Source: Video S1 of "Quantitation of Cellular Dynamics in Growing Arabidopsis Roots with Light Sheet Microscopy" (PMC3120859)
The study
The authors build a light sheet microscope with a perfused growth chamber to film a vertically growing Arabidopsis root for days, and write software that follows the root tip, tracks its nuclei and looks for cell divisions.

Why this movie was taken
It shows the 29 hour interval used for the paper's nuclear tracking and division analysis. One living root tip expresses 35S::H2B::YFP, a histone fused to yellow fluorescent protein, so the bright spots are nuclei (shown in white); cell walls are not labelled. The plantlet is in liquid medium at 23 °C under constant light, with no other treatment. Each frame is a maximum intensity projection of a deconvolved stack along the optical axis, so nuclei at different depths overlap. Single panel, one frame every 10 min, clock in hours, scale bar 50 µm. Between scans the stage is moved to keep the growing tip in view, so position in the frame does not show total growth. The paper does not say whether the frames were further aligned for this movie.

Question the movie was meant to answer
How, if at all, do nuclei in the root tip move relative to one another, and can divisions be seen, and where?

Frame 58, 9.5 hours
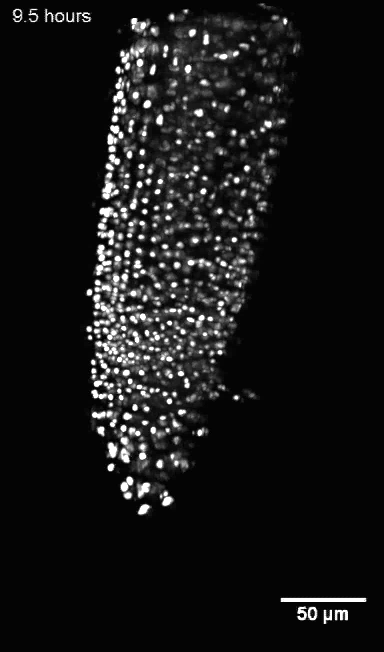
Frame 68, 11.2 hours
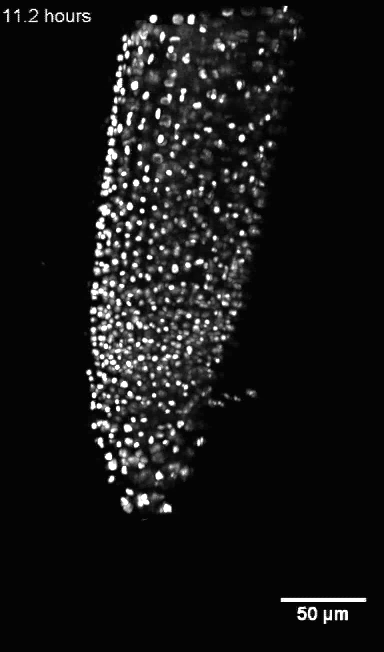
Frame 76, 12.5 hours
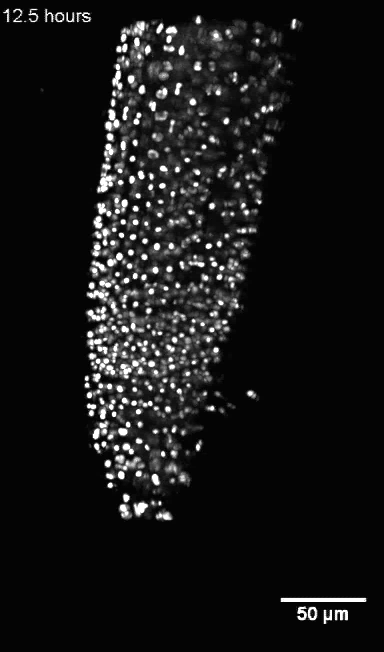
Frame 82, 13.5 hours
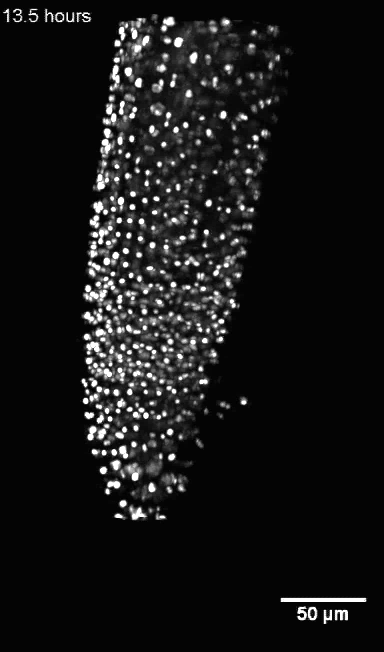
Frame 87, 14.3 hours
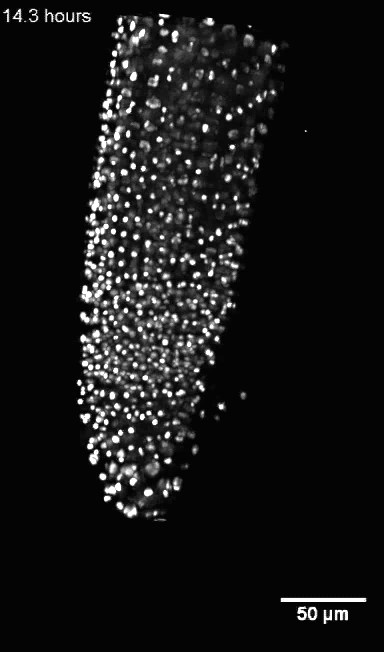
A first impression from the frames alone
The slope of the recorded-volume edge suggests a hidden slow swing of the root that alignment removed. Seen: the root axis keeps nearly the same displayed tilt throughout, but the cut shootward end does not. It is near level at 12.5 hours, slopes by very roughly 15-20 degrees around 16.7-17.0 hours, returns to near level by about 25 hours, and slopes slightly the other way by 29 hours. Around 16.7-17.0 hours the cut through the tip slopes the same way. Inference: parallel cuts turning together fit a rectangular recording window rotated to hold the root axis constant, so the movie was probably rotationally aligned. The real root would then have swung smoothly by perhaps 25 degrees, as in nutation, a gravitropic correction or bending by flow. The background leaves further alignment open, and the notes treat root direction as fixed.

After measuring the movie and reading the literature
Image alignment hid a slow root swing
In the one root filmed, the tilting edges of the recorded window suggest that the root tip slowly swung about 22 degrees one way over five to six hours and 21 to 26 degrees back over half a day, a motion the movie's image alignment hides.

The direct test, raw stacks and stage logs, is not available, and only one root was filmed. What follows is indirect.

A root growing down a narrow channel need not always point straight down. This root seems to keep one heading for 29 hours, but image alignment probably held that heading still.

The evidence lies at the borders of the recorded block. The shootward cut changes slope smoothly: about -4 degrees at 11 h, level at 12 h, +18 at 16 h, +10 at 22 h, level near 25 h, -12 at 29 h. An arched-edge fit gives a similar peak but only -8 at the end. Meanwhile the displayed axis drifts by only about 4 degrees, and the main nuclear displacement measure agrees. Between 12 and 20 h the cap is sliced flat too, and that cut turns with the upper one, 3-4 degrees shallower. Outside those hours the cap estimate is unstable and offers no support. The first reader's observation stands.

One particle in the medium gives a separate check. Between 10.3 and 12.8 h its path curves, from -5.5 through -1.3 to +1.8 degrees, while the cut averages -4.2, -1.2 and +0.6. Neither tissue growth nor edge illumination should steer it. But it is one of one, it left before the main swing, and it moved along the window's vertical, not along the tilted root axis. Either the tip was travelling downward while tilted, or flow carried the particle.

Adding cut slope to displayed axis gives an inferred heading of about 12 degrees left at 10-11 h, 10 right at 16 h and 13-16 left at 29 h, if the window is level in the lab. Roll combined with depth tilt could add a few degrees, but at the paper's average roll rate it is too slow for the main swing.

The paper covers this in general terms: registration includes rotations, the stage only translates, and roots typically rotate about all three axes. It does not say that Video S1 is rotated, and the text read and Figs 1-5 do not plot the swing. Figs S1-S4 were available as legends only.

Slow root swings are known; hydroponic maize shows periods of about 1 and 4.5 h. With one excursion each way here, cause and rhythm are untested. The useful lesson is practical: Video S1 should not be read as showing root heading. This is a probably real but expected movement, of modest interest.

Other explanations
1. Roll about the long axis with a depth tilt, roll removed by 3D registration, so that the cut plane precesses. FOR: the edge is arched at times, rough |depth tilt| 0-15 deg (noisy); the paper measures a rigid roll; Fig. 3B and 5A trajectories drift. AGAINST: 0.017 um/min at about 35 um radius is about 1.7 deg/h (my arithmetic), about 7 deg in the 4 h in which the cut turned about 17 deg; with a 15 deg tilt this changes the slope by only about 2 deg. This relies on the paper's average roll, since I could not measure roll myself. As main cause 9%; adding a few degrees, likely.
2. Uneven illumination or focus at the frame edge. AGAINST: abrupt edge (frames 88-106), cap nuclei sliced flat, both ends turn together at 12-20 h. 2%.
3. Tissue change, such as one-sided elongation. FOR: the vy(x) drift to -12.7 deg. AGAINST: that drift is monotonic, the cut is not, and the tip cut turns too. 2%.
4. Camera or chamber turned physically. AGAINST: only translation stages are described. Cannot be excluded without logs; about 4%, and it would still need the same image alignment.
5. Flow pushing the root. Compatible with the swing; no perfusion timing, so untested.

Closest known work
Nearest: PMC3120859 itself (opened): states the general fact that roots rotate about all axes and that registration includes rotation. Left as new: only the time course and size of the in-plane swing of this one root. PMC10983651 (opened by keyword): 3D root tip tracks of hydroponic maize (19 seedlings), spectral peaks at 4.5 h and 1.02 h; same kind of movement, different species and scale, measured directly and faster. PMC5498147 (opened by keyword): tracking of vertical Arabidopsis root tips; tip angle during gravistimulation; no comparable free swing in the passages read. PMC12183276 (opened by keyword): light sheet time lapse of Arabidopsis roots, notes large x and y movement and registration. PMC11695795 and PMC3533921 (opened by keyword): circumnutation and waving as known behaviours. PMC11477179, PMC10957643 and PMC5140061 seen as search openings only.

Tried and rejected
Contact-count estimate of cut angle: too noisy, top-bottom r only 0.20. Constant distance between cuts: not discriminating. Strip estimator for the top edge: jumps by many degrees, so the quantile fit was kept; this choice favours the smoother curve. Strip estimator for the bottom outside 12-20 h: unstable. First displacement script failed on a library argument. Early cluster of shed nuclei (frames 1-22): members rearrange and the top cut is off canvas. Roll from lateral drift of nuclei: biased low in a projection, not quantified. Specks in single later frames (78, 87, 123) could not be tracked, so the particle test is missing for the main swing.

